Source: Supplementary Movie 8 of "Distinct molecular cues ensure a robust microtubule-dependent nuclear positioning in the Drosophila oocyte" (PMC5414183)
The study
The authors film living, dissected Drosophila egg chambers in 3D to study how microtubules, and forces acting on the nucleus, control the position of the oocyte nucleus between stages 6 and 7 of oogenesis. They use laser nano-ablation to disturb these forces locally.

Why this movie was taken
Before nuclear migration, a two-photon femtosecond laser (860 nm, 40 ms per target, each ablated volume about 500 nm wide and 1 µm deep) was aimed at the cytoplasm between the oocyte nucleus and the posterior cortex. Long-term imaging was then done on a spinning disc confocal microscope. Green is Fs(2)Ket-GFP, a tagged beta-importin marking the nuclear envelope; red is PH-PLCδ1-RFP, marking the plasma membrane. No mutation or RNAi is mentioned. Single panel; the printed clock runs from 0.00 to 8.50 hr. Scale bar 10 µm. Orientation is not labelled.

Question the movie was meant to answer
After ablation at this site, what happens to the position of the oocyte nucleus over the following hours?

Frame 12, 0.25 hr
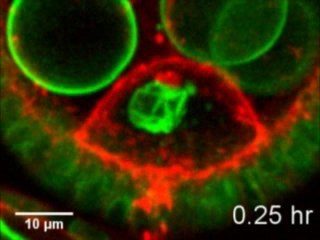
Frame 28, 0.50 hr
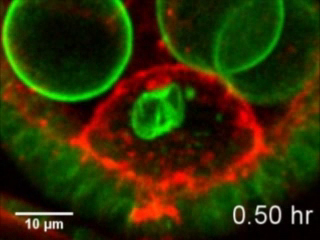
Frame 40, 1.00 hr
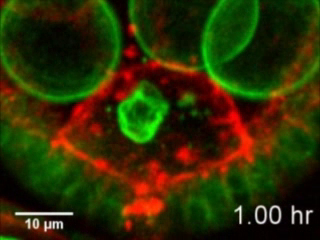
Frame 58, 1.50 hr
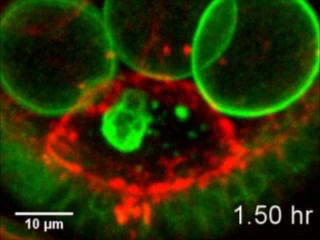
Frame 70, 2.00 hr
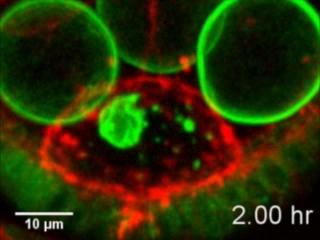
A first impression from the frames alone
Importin-beta-rich bodies become prominent in the ooplasm, reach micrometre size and persist for hours. Seen: at 0.00 hr Fs(2)Ket-GFP puncta are faint. By 1.50 hr one compact body about 2 µm across stands out among smaller puncta. Later there are many puncta, and the main body is an elongated, smooth-edged structure of roughly 3 µm that survives to the end. Bodies touch, elongate, round up and separate again (two anterior bodies, 5.50-7.00 hr). Known: oocytes store nuclear pore material in annulate lamellae. Inference: these could be annulate lamellae, importin condensates, or tagged-protein aggregates. Growth from small puncta to fewer large ones would suggest coarsening, but contacts often reverse, so liquid-like fusion is not established. The background does not mention them.

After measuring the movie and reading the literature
Importin-rich bodies in fly oocytes are ordinary
Bright blobs of a nuclear-import protein do build up in this fly egg cell and last for hours, but similar blobs are present in egg cells that no laser had touched, and they are probably the already known stores of nuclear-pore material, although no test of their contents was possible.

An oocyte stores material for the many nuclei of the future embryo, nuclear-pore components among it. The question was whether bright importin-beta-GFP bodies that build up after laser ablation are anything more. Their contents could not be tested: this movie has no nucleoporin, membrane-store or lamin marker.

The bodies are real. The movie has 35 time points. One body, first clear of the nucleus at 0.50 h, can be placed up to 8.50 h. Its half-maximum outline is 2.4 um2 at 0.50 h, 3.5 at 2.00 h, 6.0 at 4.25 h, 8.8 at 7.00 h and 5.1 at 8.50 h. Only the first rise is free of clipping; at sampled times from 2.75 to 8.00 h, 11-28% of its pixels are saturated, and the oocyte nucleus brightens in the same period, so later growth is an upper bound. Detected spots do not become fewer, and the one pair followed looks merged at 6.50 h and is two again at 6.75 h. Coarsening by fusion is not shown.

The bodies do not need ablation. They are present in 3 of 3 unablated movies opened, in one from the first frame, in an oocyte with marked centrosomes (Fig. 4d), and before the laser in Supplementary Fig. 2K. Among three ablated oocytes, this one and s10 have large bodies, while s8 has only faint puncta. That count, with unequal display settings and culture times, gives no support for an ablation effect.

What they are is inferred. The tag binds nucleoporins, fly ooplasm accumulates pore components attributed to annulate lamellae, and fly oocyte nucleoporin condensates are said to mature into annulate lamellae (citing a paper I could not read). I put this at about 65%. Against it, the source's single Nup107-RFP oocyte shows small spots and no micrometre body. Aggregation of the tagged protein or a stress response, about 20%, fits the wrinkled nurse nuclei and bright, filled oocyte nucleus late here and the stress-sensitivity of worm foci; presence at time zero in other oocytes weakens it but does not exclude an effect of dissection. Origin from the nuclear envelope, about 8%, is suggested by a body touching the nucleus here and in Supplementary Fig. 2K,L, but overlap suffices.

The source prints the bodies in Figures 2, 3, 4 and Supplementary Fig. 2 without comment in the text searched. A correct observation of a probably ordinary, known feature.

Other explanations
1) Tagged-protein or stress aggregates, alone or on top of normal stores, about 20%. For: nurse nuclei wrinkle and the oocyte nucleus becomes a bright mass late here; the largest bodies are in the two long ablated movies, main and s10; worm Nup foci rise with stress and arrest. Against: present at 0.00 h in s11 and s10 and before ablation in Supplementary Fig. 2K; no growth trend in s11 (largest 3.7 um2 early, 0.9-2.5 later). Dissection itself precedes all these frames, so it is not excluded. 
2) Pieces of the oocyte nuclear envelope, about 8%. For: main body first seen at a nuclear corner and a body sits on the nuclear edge in Supplementary Fig. 2K, L. Against: projection overlap or attachment is enough; many other bodies appear away from the nucleus. The nuclear area did not fall steadily, but a projected area is a weak test. 
3) Laser debris as the sole source, about 2%: the supplement mentions residual aggregates from ablation in another, short-term experiment, but bodies exist without or before ablation. 
4) Focus or display change as the sole cause of the rise, about 5%: the unclipped growth is modest and no 3D stack is available. 
5) Liquid coarsening as mechanism: not supported, number does not fall and the one followed contact reversed (1 of 1 pair).

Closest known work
PMC12934936 (preprint, opened by search terms), nearest: NPC components accumulate in the ooplasm of developing Drosophila oocytes, consistent with annulate lamellae; it also follows Ketel, but its reduction in early cysts. Differs: no live Ketel-GFP bodies at stage 6-7 in the passages read. PMC4967450 (opened): annulate lamellae insert into the envelope in fly embryos and may be made in oogenesis; passages read show no importin-beta oocyte bodies. PMC10308366 (opened): C. elegans oocyte Nup foci are stress-sensitive condensates; transport receptors keep Nups soluble; states that fly oogenesis Nup condensates mature into annulate lamellae, citing Hampoelz 2019b. That primary paper was not returned by searches and was not read. PMC5414183 (source). Left as new: only a several-hour live record of single importin-beta bodies in one oocyte.

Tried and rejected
Polygon segmentation lost the main body through its size cap; replaced by half-maximum outlines. The first threshold pass included follicle and nurse signal. The cross-movie finder counts clipped bodies several times in s10 and main, so its counts there are not used, and some s10 hits are at the membrane. It finds the visible bodies in main (positive control) but none in s8 although faint puncta can be seen, so that zero is weak. Displays differ between movies; sizes are compared loosely. The follicle strip was tried as a brightness reference but drifts and bleaches, so no gain correction was made. Tested and not established: coarsening, fusion, budding from the nucleus, an ablation effect.

